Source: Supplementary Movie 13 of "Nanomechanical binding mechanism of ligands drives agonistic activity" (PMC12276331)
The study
The authors compare how anti-CD40 antibodies of different IgG subclasses and the natural trimeric ligand, CD40L, bind the human immune receptor CD40. They use single-molecule force spectroscopy on living cells and high-speed atomic force microscopy (HS-AFM) of purified proteins.

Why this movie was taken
It looks at a mixture of the soluble extracellular part of human CD40 and trimeric human CD40L, with no cells or membrane. The two proteins were pre-mixed and incubated for 45 min, then pipetted onto a mica surface and scanned in buffer by HS-AFM. There is one panel and no fluorescent marker: this is a topography image, in which brighter orange should mean higher above the surface (no height scale is given). No label tells CD40 from CD40L. The printed clock runs from 0 to 80.355 s over 166 frames, about 0.5 s per frame if evenly spaced. Scale bar 100 nm. The first and last frames show different arrangements; whether the scanned area was moved is not stated.

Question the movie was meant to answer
What does the pre-incubated mixture look like on the surface, and how does it behave over time?

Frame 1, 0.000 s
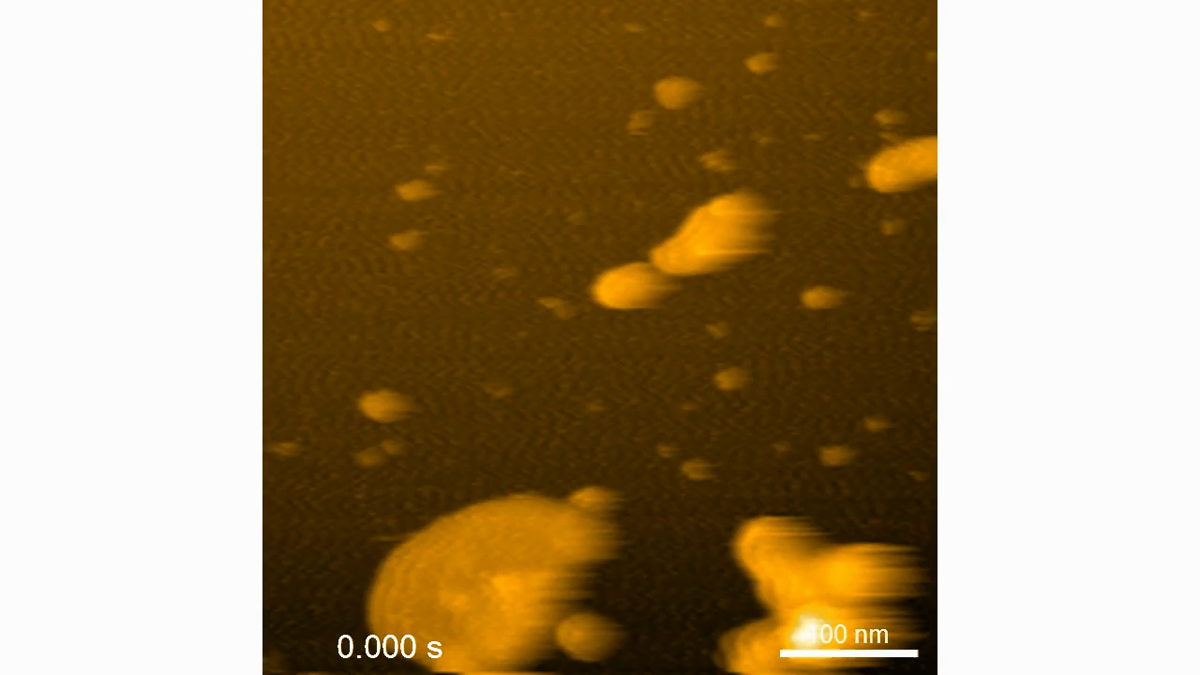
CD40 is a receptor on B cells and other antigen-presenting cells, and its ligand CD40L is a trimer of the TNF family. CD40 docks at the grooves between CD40L subunits, so one trimer can hold up to three receptors, although the crystallised complex had two sites filled (PMC6683420). On cells, this gathers receptor tails so that TRAF adaptors can bind and signal. Here only the soluble CD40 ectodomain is present, without membrane or tails, so the experiment asks what ligand and receptor build by themselves, and whether those assemblies hold, grow or rearrange on mica.

After 45 min together, the proteins already occupy very different size classes. Scattered small particles, roughly 10–30 nm across, could be free proteins, single complexes or small oligomers; the tip broadens them, and height alone cannot tell CD40 from CD40L. Bodies of about 50–90 nm, two of them touching, and a lobed cluster are far larger than one trimer with three receptors, which should span only 10–20 nm. The largest body, over 150 nm wide, has a broad, fairly even top with higher patches, suggesting a layer of many molecules. A trimer capped by single receptors could not grow this far, so complexes would need a further link. CD40 can pair through its extracellular region (PMC6683420), but nonspecific aggregation or spreading on mica could look alike. The smeared right-hand edges probably reflect the tip's scanning rather than protein motion.

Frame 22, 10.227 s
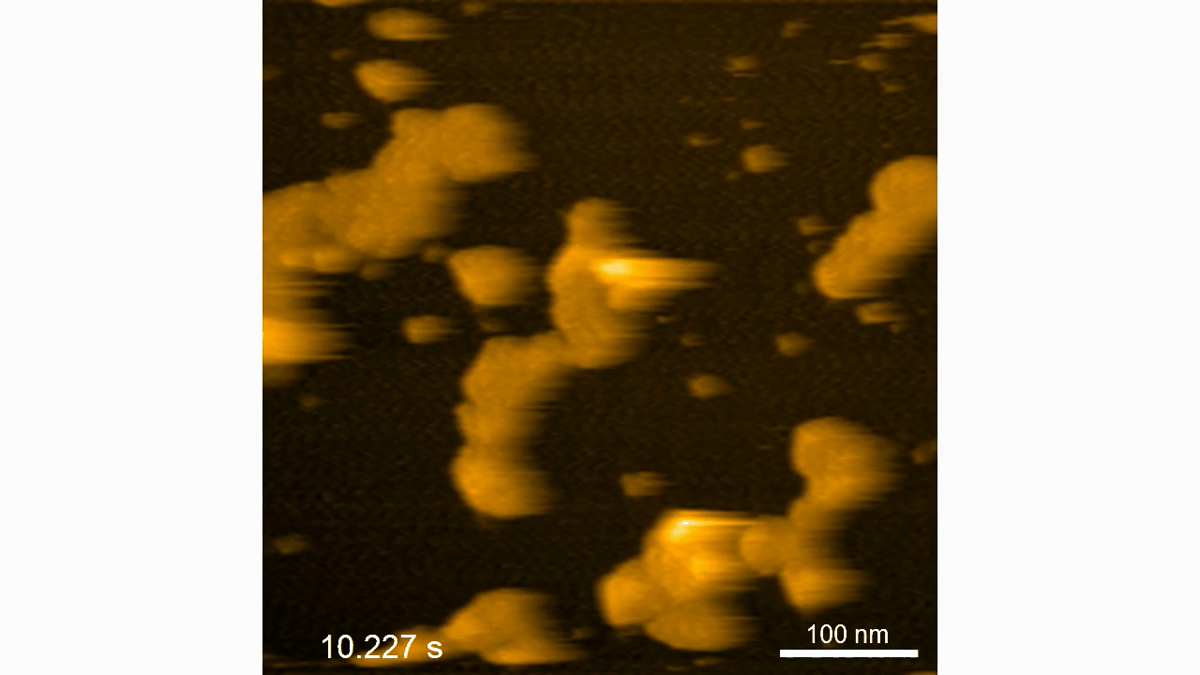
The assemblies hold together rather than grow over these 10 s. Everything on the mica travels down the field in step and new material enters from the top, so the scan has moved across the surface, and the crowded view is a different patch rather than new assembly. The touching pair keeps its outline while it crosses, as does a many-lobed cluster that enters later, so their contacts survive seconds of repeated tapping.

This patch holds branched chains, one over 200 nm long, of rounded lobes roughly 40–60 nm across joined at narrower necks. That beading suggests preformed multi-molecule units sticking together, in solution or on mica. Each lobe is itself wider than a single trimer with three receptors, so at least two levels of assembly are present: molecules packed into a unit, and units joined into a chain. CD40–CD40 contacts or nonspecific aggregation could serve at either level. Small particles remain between the chains, so incorporation is incomplete.

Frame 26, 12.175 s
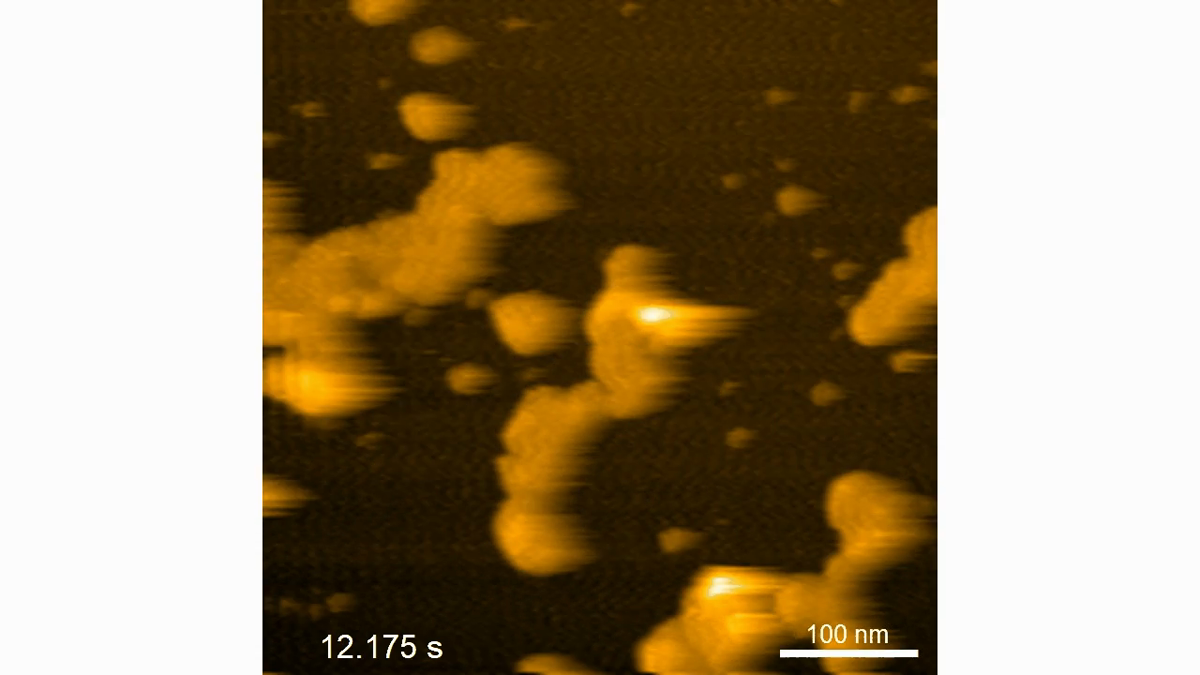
The chains neither grow, break nor bend over these 2 s. The central one keeps its curved string of lobes and its narrow neck through five successive scans, even as the whole view shifts down and sideways and then nearly settles. Its joints therefore behave as stable contacts rather than ones opening and closing within half a second, although attachment to mica could also be holding the shape. The tall knob on its upper part persists too, so it is probably protein stacked on the chain, and the streak beside it is the tip descending from that height.

The small particles hold their places relative to the chains, and none can be seen joining or leaving. They are probably pinned to mica, so their failure to join says little about binding affinity. Faint specks appear in single scans on the bare surface; these could be mobile molecules or noise. Most assembly thus seems to precede this view, during incubation or deposition.

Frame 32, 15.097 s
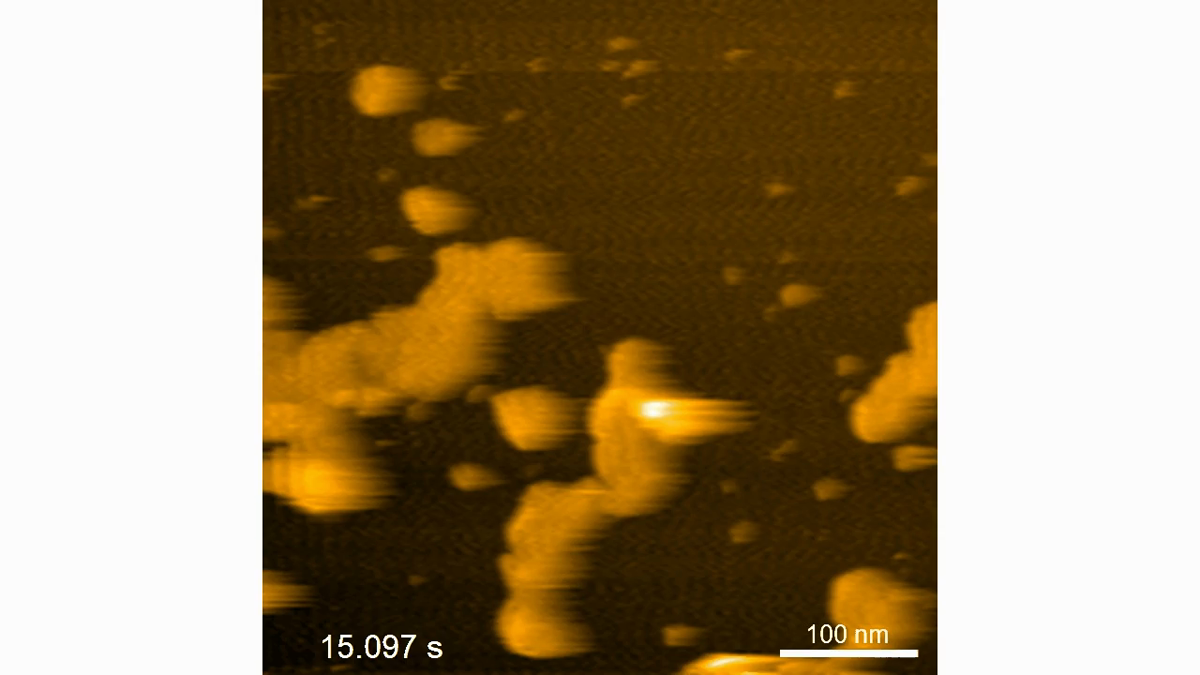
The assemblies hold their architecture for another 3 s. The central chain keeps its lobes, narrow neck and tall knob, and the broader branched body to its left keeps its outline. Nothing large moves independently; after about 10 nm of slow common drift, every structure shifts together by about 60 nm in the last scan. That is the scanned area moving, so the particles that appear at the top are newly viewed mica, not arrivals.

One body about 50–60 nm across sits roughly 10 nm from the central chain yet never docks. It matches a single chain lobe in size, which fits my guess that chains are built from preformed units, and it shows that proximity on mica is not enough for joining, probably because adsorption pins both partners. Beads of about 15 nm along the lower edge of the branched body also stay put; they could be single complexes or small oligomers bound there, or simply adsorbed beside it. Only the faintest specks come and go between scans, so any exchange with solution remains unproven.

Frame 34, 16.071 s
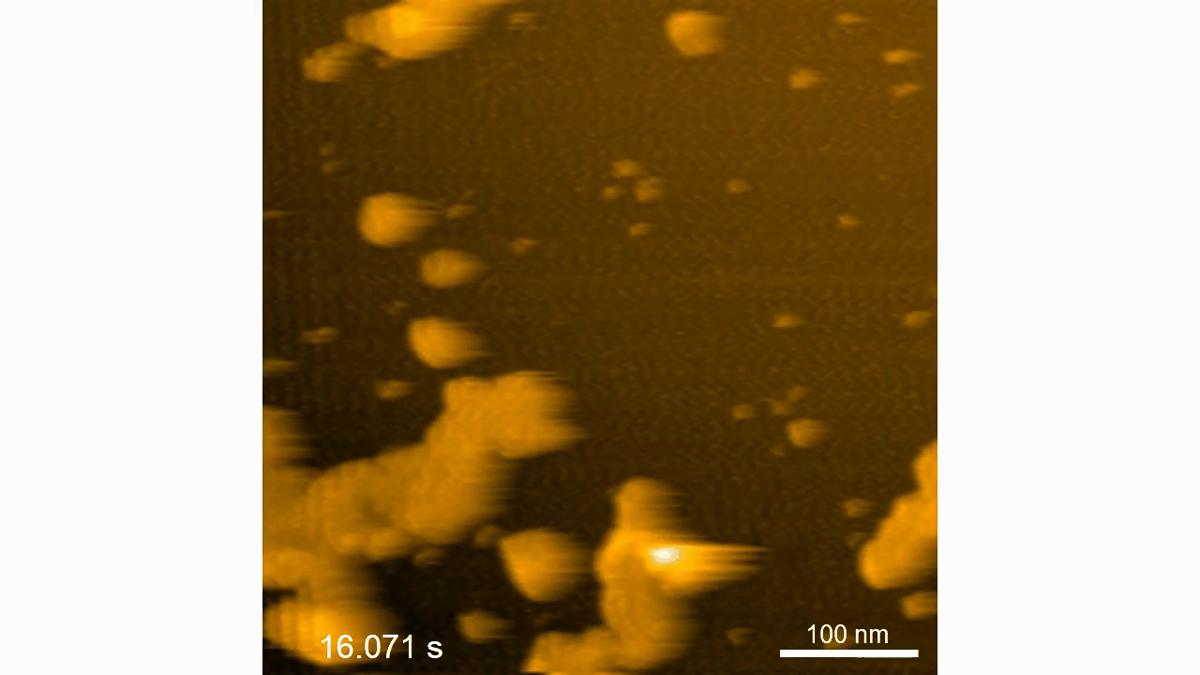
The assemblies again persist without visible remodelling. Over this second everything travels down by about 100 nm together, so the scanned area is still moving. The elongated cluster and the single round body at the top are newly viewed protein, and the lower lobes of the central chain have left the view rather than detached.

Three separate bodies, roughly 35–50 nm across, hold their spacing above the branched body, and a group of tiny particles nearby keeps its pattern. Neither set merges or drifts apart, which fits molecules immobilised by mica. Because these bodies approach chain lobes in size, they could be unjoined examples of the same kind of unit, though topography cannot establish that they share a composition.

One faint speck beside a small particle appears only in the latest scan. It could be a protein landing from solution or noise, so it is not yet evidence of exchange.

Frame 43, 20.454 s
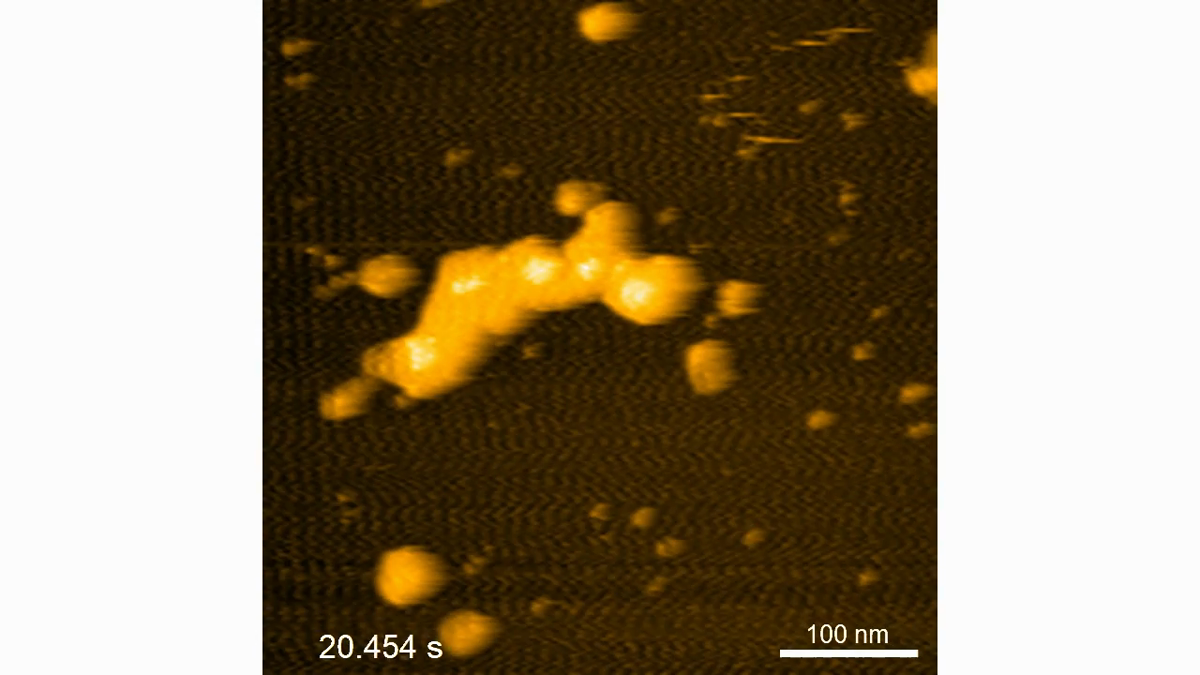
The large assemblies stay intact, but loosely held protein now shows up at the surface. The scan has moved about 250 nm, bringing into full view the elongated cluster that was at the top edge: an arched, branched chain nearly 300 nm long. Its lobes and side arm persist for about 3 s, with four or five high spots roughly 35–60 nm apart, consistent with beaded units. Those spots probably look brighter because the height display changed, not because protein was added.

Beyond the chain, short line-like streaks reappear in different places from scan to scan. They probably come from weakly adsorbed molecules moving faster than a scan takes, although tip interference is possible. Near the chain's end, a particle about 28 nm across breaks into streaks at 19.0 s and by 19.5 s is compact again about 15 nm closer, while its larger neighbour stays put. It probably rocked or slid; no docking is visible. In the cluster of tiny particles, three members keep their pattern, but a fourth speck turns up in a different spot around them in several scans. Small protein is therefore partly pinned to mica and partly free to hop along it.

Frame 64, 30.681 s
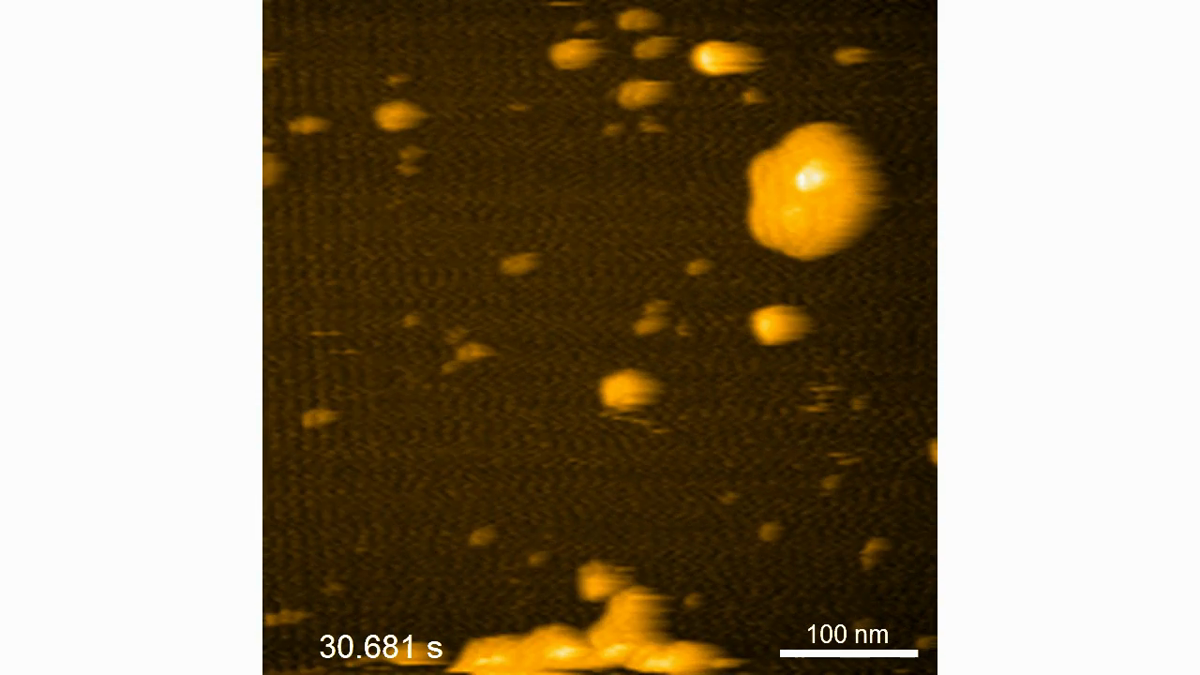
The chain gains a contact here, the first apparent docking in view. The small particle off its end, about 30 nm across and already seen to shift, is streaked at 22 s. By about 24 s it sits against the terminal lobe with no resolved gap, and a small projection stays there through 29 s, while its larger neighbour keeps its place. The particle probably slid on the mica until it was captured, although the tapping tip may have pushed it, and touching does not prove specific CD40–CD40L binding. My view that assembly precedes imaging thus needs softening: small additions remain possible.

Capture is not the usual outcome. On the open mica within the arch, a speck roughly 15–20 nm across changes place by about 10–30 nm between most scans from 23 to 29 s without joining the chain, as expected for a complex or small oligomer diffusing on the surface.

The chain's main lobes and side arm otherwise persist for the nearly 9 s they stay in view. After slow drift, the scan moves about 185 nm within three scans, exposing a compact body nearly 100 nm across with a lobed margin and one high spot. It probably packs many units together, so assembly is not exclusively chain-like. Short streaks nearby again suggest loosely held protein.

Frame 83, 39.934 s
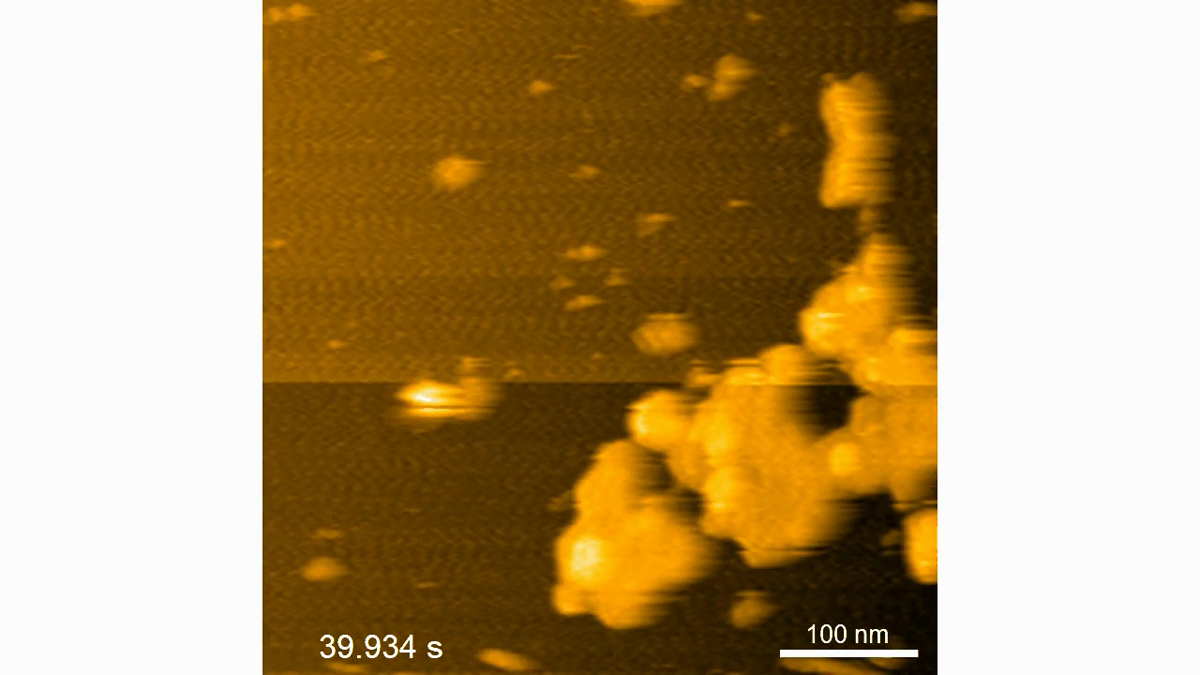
The mixture holds sheet-like networks as well as chains, and one large body near this network was not firmly anchored. As the scan moves onto new mica, a connected assembly over 300 nm across comes into view. Broad, even-topped patches roughly 110–120 nm wide, edged by rounded lobes, partly enclose bare mica. Units apparently packed side by side as well as end to end, suggesting several contacts per unit, though spreading on mica could flatten aggregates similarly. The lower patch keeps its outline and high spot for about 6 s, so this assembly predates its viewing.

Beside the network, a tall body streaked across many scan lines at 38.5 s is gone by the next scan, 0.5 s later, while neighbouring particles keep their pattern. Two compact particles, about 35 and 15 nm across, lie where it had been and stay there, perhaps remnants. Its edge steps sideways from line to line, so the tip was probably pushing it. An elongated two-lobed body that comes into view about 80 nm away at 39.9 s may be part of it, but that spot was outside the earlier views, so the link is unproven. Large aggregates can therefore be loosely attached too. The abrupt background step is a height-levelling change, not protein.

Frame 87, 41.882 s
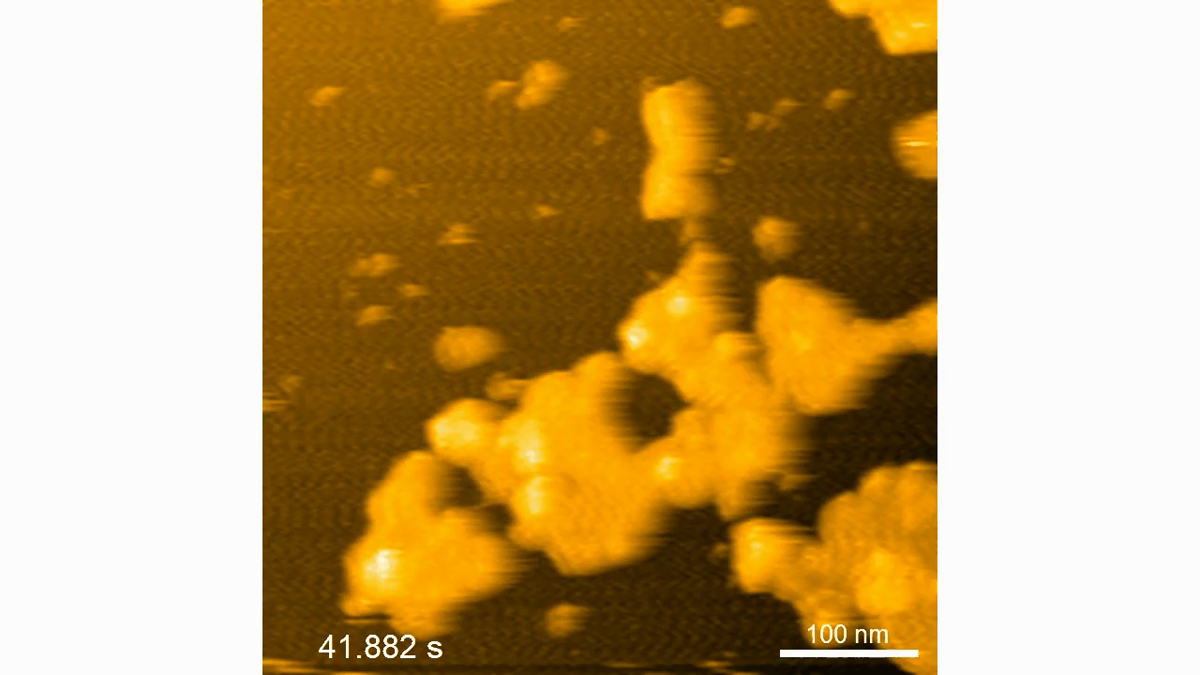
The network holds its shape at every scale I can resolve, and it proves to be a closed ring. Two broad patches and the lobed bridges between them fully enclose a pore of bare mica, about 55 nm across at half height, which neither fills nor opens over five scans while the view slides sideways by more than 100 nm. A pore this stable suggests rigid, multiply connected units, or units fixed by mica, rather than a fluid-like condensate, which would tend to round up. High spots about 35–40 nm apart also persist, fitting packed units or protein stacked on top.

Newly viewed mica reveals a patch roughly 85 nm across with a narrow arm, and a granular, many-lobed body. Both lie close to the network without visibly fusing.

The two-lobed body that might be the displaced aggregate keeps its smooth outline and its place beside the network in all five scans, so if it did slide, it has settled. A separate tall, elongated body farther off also holds its place until the scan carries it out of view; it was already there before the streaked body was lost, so it cannot be that body's remains.

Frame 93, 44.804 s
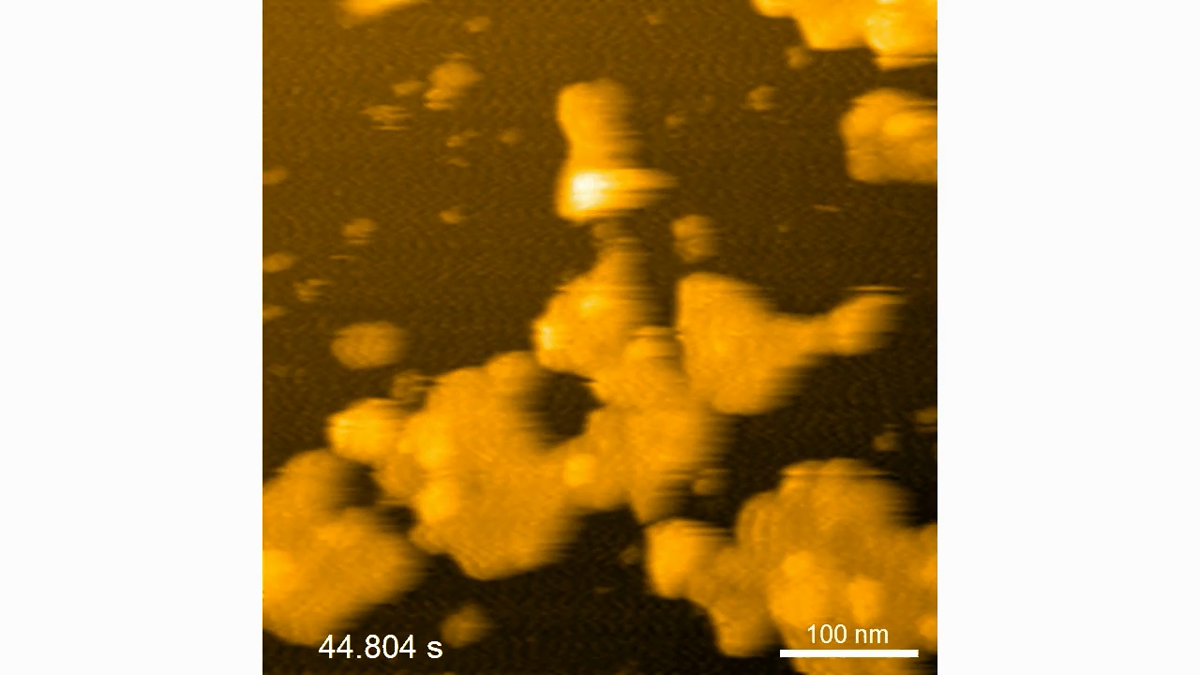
The network holds while its surface becomes the place where material comes and goes. The two-lobed body above it has a smooth lower lobe through 44.3 s, then carries a tall, streaked cap in the latest scan. Protein or a small aggregate has probably landed on it or been dropped by the tip, but one scan cannot show that it stays bound.

The reverse appears about 150 nm away: a neighbouring body is tall and streaked from 42.4 to 43.3 s, then flat-topped by 43.8 s. Loose material on top probably detached or was swept off by the tip. Streaks between the two bodies around 43–44 s fit mobile protein, though transfer from one to the other is only a guess. Weakly held upper material over a stable base suggests that mica helps hold the lowest layer.

The pore neither closes nor widens, and the narrow arm, now fully in view, ends in a rounded lobe about 45 nm across, resembling the chain units.

